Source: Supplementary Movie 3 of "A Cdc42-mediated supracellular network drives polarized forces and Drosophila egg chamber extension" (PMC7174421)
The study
The authors study how the Drosophila egg chamber elongates during oogenesis. They image the basal side of the follicle cells, the single-layered epithelium around the germline, and use genetic, optogenetic and laser tools to test what small GTPases (Cdc42, Rho1, Rac1) do to basal actin and non-muscle myosin II (Myo-II).

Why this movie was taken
It is one of a set of live recordings of basal Myo-II in control cells and in cells expressing a dominant-negative GTPase. Here, clone cells express dominant-negative Rho1 (Rho1DN) and are marked by the membrane marker mCD8GFP; unmarked cells do not express it. Egg chambers were dissected and imaged live by confocal microscopy in a plane about 1 µm inside the basal surface. Left panel: CD8 (grey). Middle: MyoII-mCherry (grey), reporting Myo-II. Right: merge, CD8 green and MyoII red. The printed clock runs from 00':00" to 28':00" (minutes and seconds) over 57 frames, about 30 s apart. Scale bar 5 µm.

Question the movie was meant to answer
How do the level and arrangement of basal Myo-II behave over time in a follicle cell expressing Rho1DN?

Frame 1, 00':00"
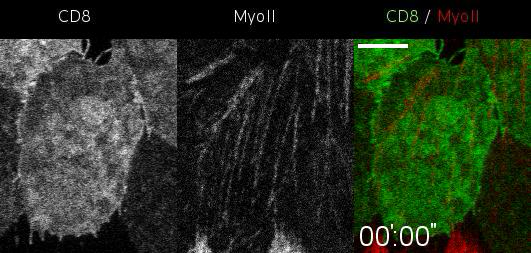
The basal face of a follicle epithelium is on view: a single sheet of cells enclosing the germline, each cell anchored to basement membrane by parallel actin bundles. Non-muscle myosin II (Myo-II) pulls on these bundles, and in mid-oogenesis its basal level is known to rise and fall over several minutes. Because the bundles run around the egg chamber's circumference, their tension acts like a corset that helps the chamber lengthen. Active Rho1 normally drives Rho kinase, which phosphorylates the myosin regulatory light chain and so promotes Myo-II assembly and contraction. Rho1DN should block that activation, which tests how much basal Myo-II depends on it.

The central CD8-marked cell starts with little basal Myo-II, but the myosin is still ordered: thin, separate, roughly parallel fibres cross most of its length, with a denser group fanning toward one end. The CD8-negative cells at its opposite end hold far stronger Myo-II, consistent with Rho1 loss lowering recruitment, although only their edges are in view. Several neighbours carry clear CD8, so much of this patch is probably mutant. Two flanking cells carry only faint CD8 and weak, diffuse Myo-II, so their genotype is uncertain and they cannot serve as controls. Fine membrane projections fringe the border with the CD8-negative cells, and membrane strands span a dark, Myo-II-poor space at the other end, possibly a basal gap between cells. One frame cannot show whether Myo-II oscillates.

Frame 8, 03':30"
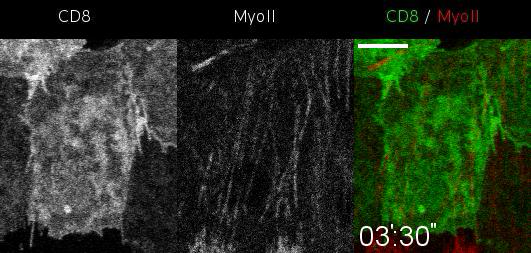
The Rho1DN cell remodels its sparse Myo-II fibre by fibre, without a clear whole-cell pulse. The oblique group near the gap persists until about 2 minutes, then gives way to steeper, fainter fibres. It either disassembled or swung toward the cell's long axis. By 03':30" thin fibres converge and branch in the opposite half, so the cell still builds ordered bundles despite reduced Rho1 activity.

Meanwhile the basal face changes from oval to nearly rectangular, mainly because its rounded flank near the gap moves inward. The cell does not clearly spread into the gap: the whole field steps about 0.7 µm that way between 02':30" and 03':00", carrying every cell with it, and the gap keeps its width while its membrane strands disappear. Adjacent CD8-marked cells extend pointed processes along its flanks, probably Rac- or Cdc42-driven, so protrusion continues. One marked neighbour keeps a strong oblique bundle, showing that Rho1DN does not remove Myo-II evenly. The CD8-negative cells' Myo-II falls by roughly a third by 02':30", possibly part of their normal cycle; its apparent recovery at 03':00" coincides with the field step, which exposes more of these cells.

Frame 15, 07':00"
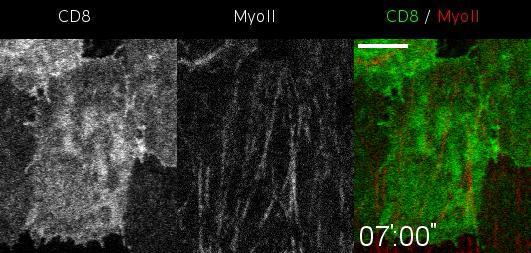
The Rho1DN cell concentrates its limited Myo-II into fewer, stronger fibres. Most thin fibres fade to their weakest around 04':30"–05':00", yet one long fibre along a flank brightens steadily from about 03':30" to 06':00". These opposite changes at the same time point to fibre-by-fibre control rather than a shared pulse or a focal effect alone. Oblique fibres then reappear and branch near the strong one, and by 07':00" the cell's fibre signal is about half as strong again as at 05':00". Myosin assembly and bundling are therefore still occurring, perhaps through residual Rho1 or another kinase acting on the light chain.

The sheet drifts by roughly 0.7 µm toward the unmarked cells, so the gap comes back into view without the cell actively withdrawing from it. The marked neighbour on the strong fibre's side does more than drift: its border advances about 1.5 µm relative to the central cell's far edge, moving over or displacing a faintly marked cell. The flank processes become several separate thin filaments by 07':00", so these protrusions remodel within minutes rather than ending. The other marked neighbour keeps its strong bundle, which bends by 07':00".

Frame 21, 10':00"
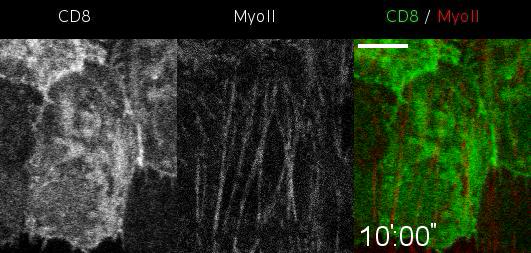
The Rho1DN cell adds Myo-II again, going from one dominant flank fibre to several long, nearly parallel ones. From about 07':30" to 09':30" a fibre near the opposite flank strengthens and becomes continuous over much of the cell, with others beside it, while the original flank fibre dims by about a fifth by 09':00" and then holds steady. The cell can therefore still assemble and align bundles with Rho1 activity lowered, but individual fibres gain and lose Myo-II at different times rather than in a shared pulse.

The marked neighbour's strong bundle thins into diffuse signal from about 08':00" while lying ever closer to the edge of the field, and is lost by 10':00". It probably disassembled, but partial exit from view cannot be excluded. Meanwhile the gap closes, mostly between 08':30" and 10':00": that neighbour's border extends into it as the central cell's end rounds. The marked neighbour on the original fibre's side continues to advance by nearly 1 µm. From about 09':00" sharper cell borders and ring-like internal membranes suggest a slightly deeper focal plane, which could exaggerate the closure but came after most of the flank fibre's dimming.

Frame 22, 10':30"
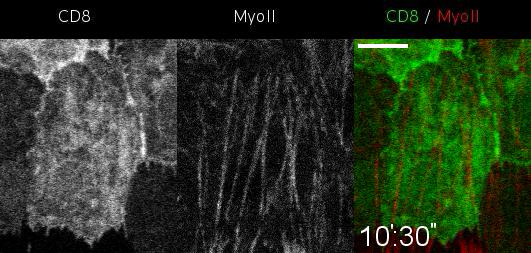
The Rho1DN cell keeps the same set of long, nearly parallel Myo-II fibres, including the crossing pair near one flank, so this half minute shows persistence rather than new assembly. The ring-like internal membranes give way to a more even CD8 signal, which suggests the focal plane has returned closer to the basal cortex. The fibres' strength is essentially unchanged across this step, and the dimmed flank fibre does not recover, so its loss of Myo-II over the previous minutes was probably real rather than optical.

The whole field shifts together by about 1 µm away from the unmarked cells, indicating tissue or sample movement rather than active spreading by the Rho1DN cell. That shift also carries the former site of the marked neighbour's strong bundle to the edge of view, so the bundle's absence now says little about whether it disassembled. Stronger Myo-II shows at the unmarked cells' edges, but the shift exposes more of them, so a contractile pulse is not established.

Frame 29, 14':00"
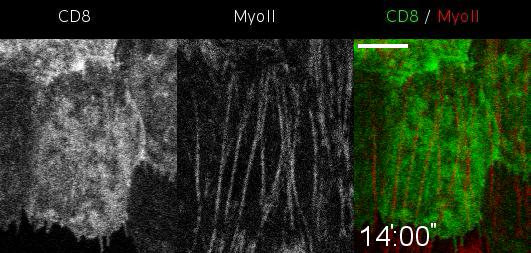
The Rho1DN cell now holds its Myo-II in a steadier array: the long fibres already present at 10':30" last through these 3.5 minutes, and several become longer and more continuous. The crossing fibres near one flank remain joined but open into a clearer fork. Lowered Rho1 activity therefore still permits durable bundles, probably anchored at basal adhesions. The cell's overall fibre signal rises by a further 10–20% to about 12':00" and then stays near that level, so it steps up to a plateau and does not pulse.

The CD8-marked neighbour along that flank gains several parallel fibres from about 10':30"–12':00", so bundle assembly varies between marked cells. The unmarked cells' visible edges brighten around 11':30"–12':30" and then weaken, perhaps a brief part of their normal cycle.

From about 13':00", thin membrane projections become prominent along the central cell's border facing them. The border itself barely withdraws, because most of its apparent movement is another small step of the whole field. The projections may be intercellular filopodia, which in this epithelium reach into neighbouring cortices and can anchor cells together (PMC7961075), or retraction fibres left at attachment points. Rho1DN would not necessarily block filopodia.

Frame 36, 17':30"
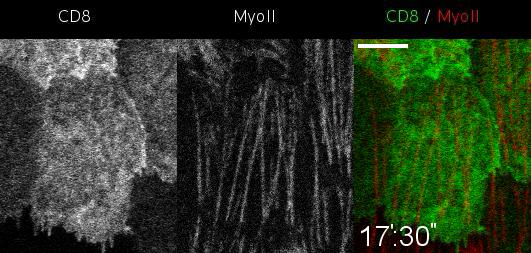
The Rho1DN cell keeps its stable core of Myo-II fibres but lets one side of the array go. Its long fibre on the flank opposite the fork dims gradually from the start of this interval, and after about 16':00" its gap end disappears, while the fibres beside it stay sharp. Focus alone is therefore unlikely to explain the loss, and local disassembly or detachment is more probable. The remaining fibres converge toward the gap end and fan out toward the unmarked cells, perhaps because they share an anchorage region. There is still no whole-cell pulse.

Marked neighbours behave differently. The one along the fork-side flank strengthens its parallel bundles, most clearly from 16':30", and they stop near its own border. The one beyond the former gap, the most strongly CD8-marked cell, shows short oblique and curved fibres again and accumulates dense Myo-II in its far corner, at roughly twice the central cell's level by 17':00". Marked cells therefore do not all hold little Myo-II. A return toward the basal cortex after 14':30" may exaggerate these gains. The fork-side neighbour's border also moves roughly 1 µm toward the unmarked cells, with small projections, while the central cell's far edge moves less.

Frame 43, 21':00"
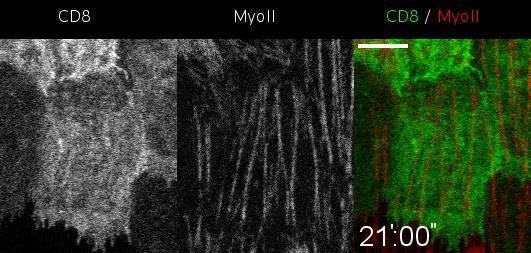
The Rho1DN cell keeps its Myo-II fibres but changes their geometry. At 17':30" several converged toward one point near the former gap; by 21':00" their ends there are more separate, while two on the fork side meet toward the unmarked cells. This weakens my suggestion of one shared anchorage: fibres probably slide, reattach or exchange Myo-II at separate sites. The lost flank fibre does not return. The cell's fibre signal sags by roughly 15% until about 20':00" and partly recovers by 21':00", a slow, shallow change rather than a whole-cell pulse.

The marked neighbour beyond the former gap sends a thin process along one flank of the central cell around 18':30"–19':00", then another, curved process from its opposite corner from 20':00". Protrusion therefore continues locally, plausibly through Rac or Cdc42. The central cell's Myo-II fibres enter the CD8-poor band beside this neighbour, so that band is probably basal cortex rather than open gap.

Part of the central cell's border facing the unmarked cells withdraws slightly while its fringe becomes more prominent. That fits retraction fibres, though intercellular filopodia, known in this epithelium (PMC7961075), are at least as plausible.

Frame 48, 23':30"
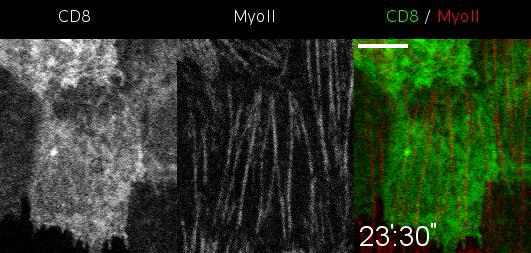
The Rho1DN cell keeps its core of Myo-II fibres and appears to rebuild part of the side it lost earlier. From about 23':00", thin oblique fibres become clearer on that side, near the gap end, while the established long fibres hold their positions and roughly their intensity. Residual Rho1 activity or another light-chain kinase probably still supports local assembly, again without a whole-cell pulse.

The marked neighbour beyond the CD8-poor band also lengthens its oblique fibres into more continuous bundles, although a small focal change, suggested by its softer border from 22':30", may exaggerate both gains.

That neighbour's curved process does not keep extending. It hooks inward by 22':30" and forms a small ring against its own corner by 23':30", perhaps folding as it retracts, so these protrusions remain short-lived.

A compact CD8 spot becomes prominent in the central cell at 21':30" and then persists nearly in place, possibly an endosome or a local membrane fold.

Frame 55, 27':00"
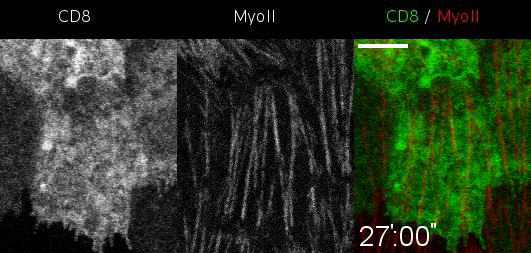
The Rho1DN cell keeps its long Myo-II fibres and consolidates the side it had begun to rebuild. The oblique fibres there persist, and the main central fibres hold their spacing near the CD8-poor band, about 1.3 and 1.9 µm apart, while a thin additional fibre becomes clearer between two of them. That points to local assembly or splitting within a stable framework rather than fibres being drawn together. Individual segments brighten, but again there is no whole-cell pulse, so lowered Rho1 activity still permits durable, slowly rearranging bundles. From about 26':00", parallel Myo-II fibres become more evident at the unmarked cells' edges, possibly a rise in their normal cycle.

The marked neighbour's hooked process was not simply retracting, as I had suggested: it reopens and extends along the central cell's flank at 24':00"–24':30", then disappears by about 26':00". A blunter process persists at that neighbour's opposite corner, so protrusion switches sites.

The CD8 spot moves about 1 µm toward the flank by 26':00", and another appears farther along it from about 25':00", favouring mobile endosomes or shifting membrane folds. Fringes at the unmarked border lengthen modestly.

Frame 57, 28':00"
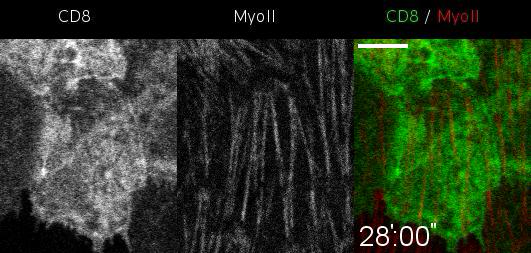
The Rho1DN cell ends the recording with its long Myo-II fibres in place and still no whole-cell pulse; the slight dimming in the last frame is too small to count as one. One local change stands out: beside the marked neighbour's border, a short transverse Myo-II strand appears in the CD8-poor band at 27':30". By 28':00" an oblique segment seems to meet the end of a fork-side fibre, so filaments there may be reattaching or assembling a new link.

The two CD8 spots on the opposite flank converge. The one nearer the band stretches and moves nearly 3 µm toward the unmarked cells, leaving a faint membrane trail, and by 28':00" one spot remains. Endosome fusion or a collapsing membrane fold could explain this.

Across 28 minutes, lowered Rho1 activity leaves sparse, ordered Myo-II that rises once, between about 5 and 12 minutes, then stays near a plateau and is remodelled fibre by fibre. The wild-type cell of the companion recording instead swings nearly threefold about every 5 minutes. Earlier work likewise found that Rho1DN blocks basal Myo-II intensity and oscillation (PMC5399299). Full Rho1 activity therefore seems to support recruitment and coordinated pulsing, although no complete control cell lies in this field.

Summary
Follicle cells anchor parallel actin bundles to the basement membrane. Rho1, acting through Rho kinase, is known to promote Myo-II activity on these bundles, and rhythmic basal contraction helps the egg chamber elongate. Here the central Rho1DN cell begins with sparse but ordered Myo-II, while strong signal lies at the edges of CD8-negative cells (00':00"). Its oblique group is lost or reoriented after about 2', and most thin fibres fade by 05':00" while one flank fibre brightens. Longer, nearly parallel fibres then strengthen, and the cell's fibre signal roughly doubles by 12' and stays near that level. A crossing pair opens into a fork by 14', the opposite flank fibre dims away between about 14' and 18', and oblique fibres appear on that side from 23'. The main array lasts to 28'. Meanwhile one marked neighbour loses a strong bundle by 10', later gathers dense Myo-II and extends short-lived processes. The fork-side marked neighbour advances steadily, by about 5 µm relative to the central cell's far edge, over or past a faintly marked cell. Several apparent border shifts are steps of the whole field. Lowered Rho1 activity therefore leaves a slowly remodelled fibre network.

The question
The movie answers this largely for one cell. Fibre signal is lowest near 5', about doubles by 12', and then holds with only a 15–20% sag around 20'. No cycle repeats in 28 minutes, whereas the companion wild-type cell swings nearly threefold about every 5 minutes. Earlier work agrees that Rho1DN blocks basal Myo-II intensity and oscillation (PMC5399299). The arrangement is clear: thin fibres at 00':00" give way to fewer, longer ones by 10':00" and 14':00", and most of this array persists, with individual fibres changing at different times. Reduced level is less certain. It rests on bright CD8-negative edges, which later weaken; two flanking cells have only faint CD8, and one strongly marked neighbour reaches about twice the central cell's Myo-II. Neighbours also brighten between 10' and 12', so the rise may be partly tissue-wide or focal. Matched control cells in the same field are needed.

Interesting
First, fibres gain and lose Myo-II independently: around 05':00" one brightens while most fade, and marked neighbours differ strongly. Residual Rho1 or another light-chain kinase could sustain local assembly. I am confident of the asynchrony, less of its cause. Photobleaching single fibres, imaging a Rho1 activity sensor and inhibiting Rho kinase would test it.

Second, the fringe facing CD8-negative cells becomes more prominent (14':00", 21':00") with little real border withdrawal. In this epithelium, intercellular filopodia interdigitate with neighbouring cortices and can couple cells mechanically (PMC7961075), so the fringe may be filopodia; retraction fibres remain possible. The fringe is clear, its identity uncertain. Faster imaging of actin and integrin, with Cdc42 inhibited, would separate these.

Third, the fork-side marked neighbour's border advances about 5 µm in 28 minutes while the central cell's far edge stays nearly still. It could be spreading basally, or a faintly marked cell could be leaving the basal surface. The movement is clear, its cause unknown. Labelling all cell outlines over a wider field with z-stacks would show which cell gains basement membrane, and cutting its bundles would test whether they pull the border.

